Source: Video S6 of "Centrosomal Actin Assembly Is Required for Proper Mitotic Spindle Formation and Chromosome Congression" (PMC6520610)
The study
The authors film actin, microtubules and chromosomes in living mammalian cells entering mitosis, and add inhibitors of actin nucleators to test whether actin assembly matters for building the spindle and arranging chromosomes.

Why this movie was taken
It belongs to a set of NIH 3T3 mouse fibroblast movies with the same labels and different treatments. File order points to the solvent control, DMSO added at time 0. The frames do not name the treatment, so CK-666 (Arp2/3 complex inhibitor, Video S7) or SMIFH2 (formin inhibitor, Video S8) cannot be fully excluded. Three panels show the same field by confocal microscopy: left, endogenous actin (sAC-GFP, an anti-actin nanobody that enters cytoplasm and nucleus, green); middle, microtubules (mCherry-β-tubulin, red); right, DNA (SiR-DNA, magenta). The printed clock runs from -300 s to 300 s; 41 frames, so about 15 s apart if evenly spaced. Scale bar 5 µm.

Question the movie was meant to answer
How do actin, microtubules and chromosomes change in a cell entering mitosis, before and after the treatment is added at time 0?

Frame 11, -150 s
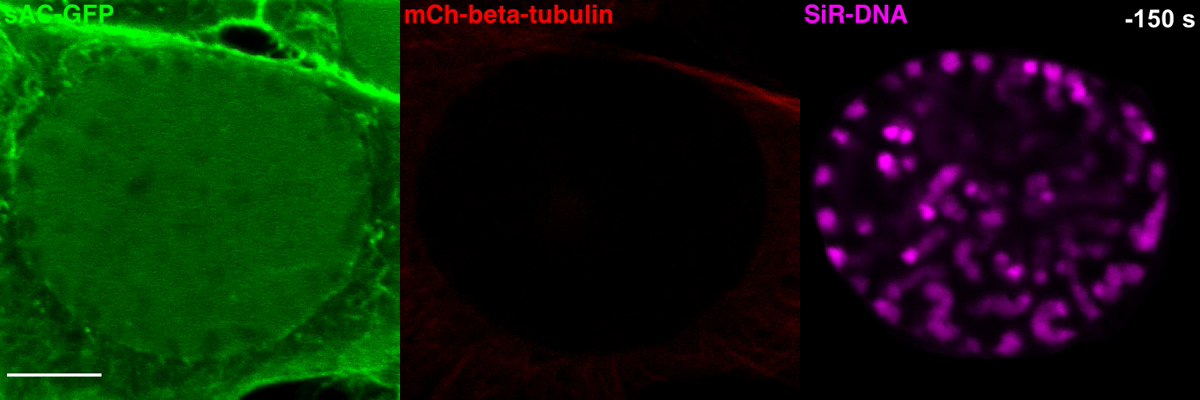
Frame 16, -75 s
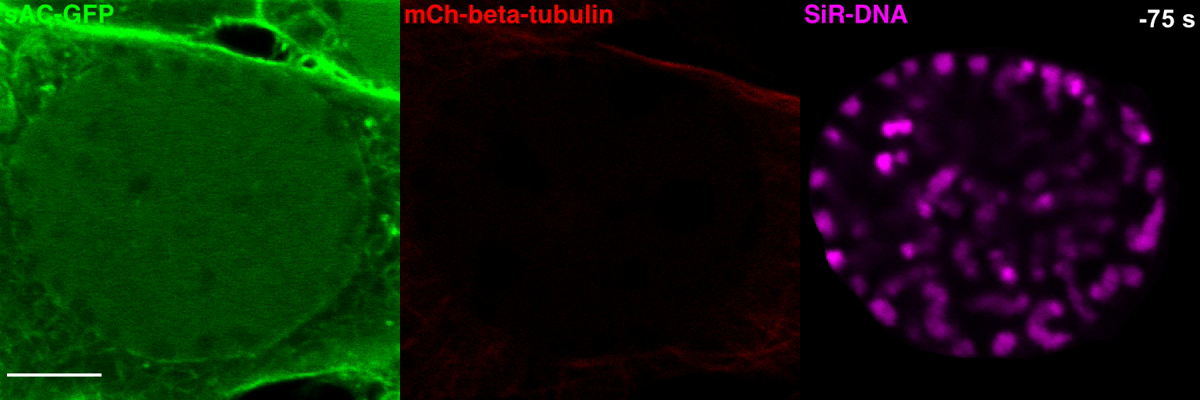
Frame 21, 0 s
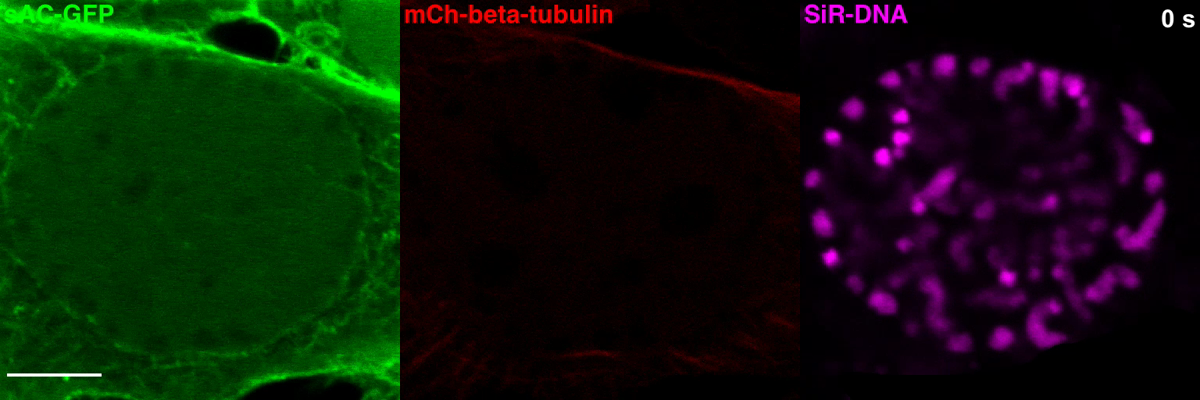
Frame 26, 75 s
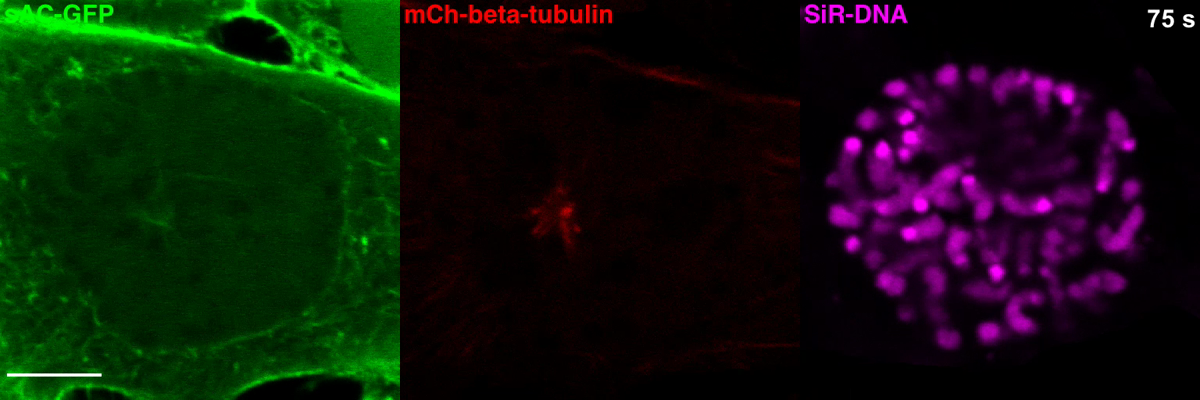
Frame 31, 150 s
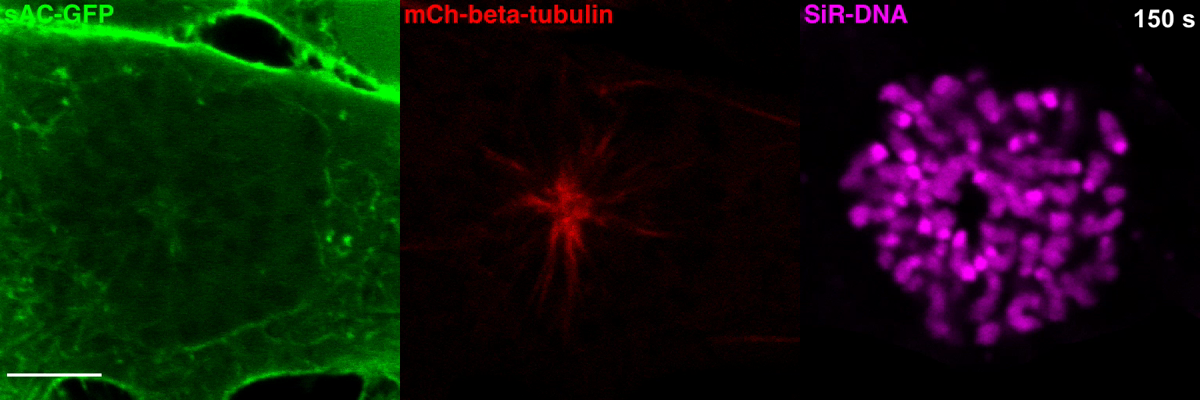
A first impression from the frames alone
Compartments that exclude tubulin but admit the actin probe outlast general tubulin entry by minutes. As mCherry-tubulin fills the nucleus, rounded areas stay tubulin-poor, two of them clear by -90 s and five by 0 s. Most fill in between about 60 and 135 s. The actin nanobody enters them as it enters their surroundings and most hold no excess DNA, so chromatin exclusion does not explain them. Nucleolar remnants that select by size or chemistry are the likeliest identity, but that is inference. If correct, nucleolar material remains a barrier to tubulin after the envelope has leaked, which could locally delay microtubule access to the chromosomes around it.

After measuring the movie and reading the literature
Round tubulin-poor islands persist in opening nuclei
As the nucleus opens for division, tubulin floods in but stays depleted in round islands that a smaller actin probe occupies freely, clearly in two mouse cells and weakly in a third; leftover nucleoli are the likely but unmarked identity.

What cannot be tested here comes first: no nucleolar marker or inert tracer was imaged, and I did not measure whether microtubules are delayed. Identity and consequence are therefore inference.

What is seen: when this fibroblast's nucleus opens, tubulin does not fill it evenly. Five rounded areas stay nearly black in the tubulin channel. They appear by frames 13-15, as soon as there is enough tubulin to reveal them. At frame 21 they hold 0.03-0.26 of the surrounding signal, against a first percentile of 0.65 for random nuclear spots. Black-level clipping exaggerates the depth. Four of the five hold no excess DNA; E does and is set aside.

The actin probe is not depleted. It does not enter with tubulin, as the first reader wrote; it was there from frame 1 and leaves with the rest of the nucleus. That argues against sealed pockets, as does a vacuole-like lumen in mmc9 that is dark in both channels. One number cuts the other way: the probe runs 5-10% above its surround at frames 21-29.

Tubulin entry was filmed in four cells. Two show the islands clearly (main, mmc8), one weakly (mmc9), and one shows nothing clear but was not measured (mmc3). mmc8 is the cleanest: a sharp disc occupying part of a DNA-free space, at about 0.53-0.75 of nearby tubulin with the actin probe flat, for 330 s after first entry and about 190 s after the surroundings level off. Chromosomes dip as deeply as the islands in mmc8 and mmc9, so the large depth difference in the main movie does not generalise; lack of DNA and the flat actin probe are the better arguments.

The claim that most islands fill by 135 s is not supported. They become paler and blurred, but at frame 30 still read 0.31-0.72, with unreliable tracking. Nor did the mmc8 or mmc9 islands reach parity.

Nucleolar remnants are the likeliest identity, about 70%, from roundness, size, number and DNA-poor interior. Selection by size is unproven: one opened paper reports practical exclusion of 27-108 kDa GFP oligomers from interphase nucleoli, which would predict some loss of our probe, while another cites entry of 150 kDa. Nucleolar exclusion of proteins is thus known; seeing it for tubulin as the envelope opens is the small new part. The source text, methods and Figure 3 do not mention it, and two likely older papers could not be read.

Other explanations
1. Condensed chromatin. Main cell: chromosomes 0.65-0.77 red and 0.89-0.92 green, holes 0.02-0.17 red with green at parity or slightly above. Against this, the depth contrast does not repeat: in mmc8 chromosomes (0.54-0.91) are as deep as the disc (0.53-0.75) and deeper after about frame 51, and in mmc9 they match. What separates disc from chromatin there is the absence of DNA and the flat green. Under 5% for A-D and mmc8; open for E; about 10% for mmc9, through out-of-focus chromosomes.
2. Membrane-bounded pockets. A vacuole-like lumen in mmc9 is dark in both channels, unlike the holes. A sealed nucleoplasm pocket should keep its nanobody; hole green instead falls with the nucleus within 10%. Against me, the 1.05-1.10 excess at frames 21-29 is in the direction a leaky pocket would give, and bleaching may cause part of the shared fall. About 10%.
3. Other nuclear bodies or RNP-rich territory: not excluded without markers. About 15%.
4. Noise, compression, clipping, focus: random spots do not reach these depths, the areas persist over many frames, and mmc8 is well above black level. Under 2% for existence.
5. Slow diffusion versus low partitioning: the mmc8 disc stays at 0.64-0.75 for about 190 s after its surround levels off, which favours low partitioning in that one cell, so 'barrier' may be the wrong word.

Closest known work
Nearest: PMC2660426 (opened by passages): eGFP oligomers of 27-108 kDa are practically excluded from interphase nucleoli while chromatin density does not matter. Same: nucleoli deplete proteins not tied to them. Differs: interphase, no tubulin, no envelope opening. It also sits awkwardly with our result, because it reports exclusion of GFP-sized probes and our nanobody-GFP is not depleted.
PMC6679011 (opened by passages): cites work in which nucleoli admit GFP pentamers of up to 150 kDa; argues against a simple size cut-off for tubulin.
PMC5778756 (opened by passages): tubulin redistributes on envelope permeabilisation in HeLa; no nucleolar passage returned.
PMC8823707 (opened by passages): barrier loss early in prophase; stepwise loss of nucleolar factors from chromatin.
PMC4032110 (abstract only): nucleolar proteins move to the chromosome periphery in mitosis.
Left as new: tubulin-poor, probe-permissive islands during tubulin entry, seen in 3 cells (2 clear). Two older likely papers were not in the open collection, so priority is uncertain.

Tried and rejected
Convex-hull mask for mmc8/mmc9 included cytoplasm (it gave green ratios down to 0.66 in mmc8); replaced by a local DNA-free ring and line profiles. mmc9 ratios before about frame 50 are near zero signal and not used; its late values (frames 62-66, green 0.96 falling to 0.82) are contaminated by chromosomes moving in, as is the shrinking mmc8 core after frame 57. A minimum-filter null was not clean at frames 15 and 17 (0.05, 0.18 outside holes; the first equals the holes), near black level and with the mask touching edges; at frame 21 it separates (0.38 against 0.03-0.20). Fill times were dropped. Corrected from my first version: the mmc8 disc lasts over 5 min from first entry, but only about 190 s after the surround levels off. Not run: measurement of mmc3, microtubule entry into islands, motion of adjacent chromosomes, chromocentre enrichment at island rims.

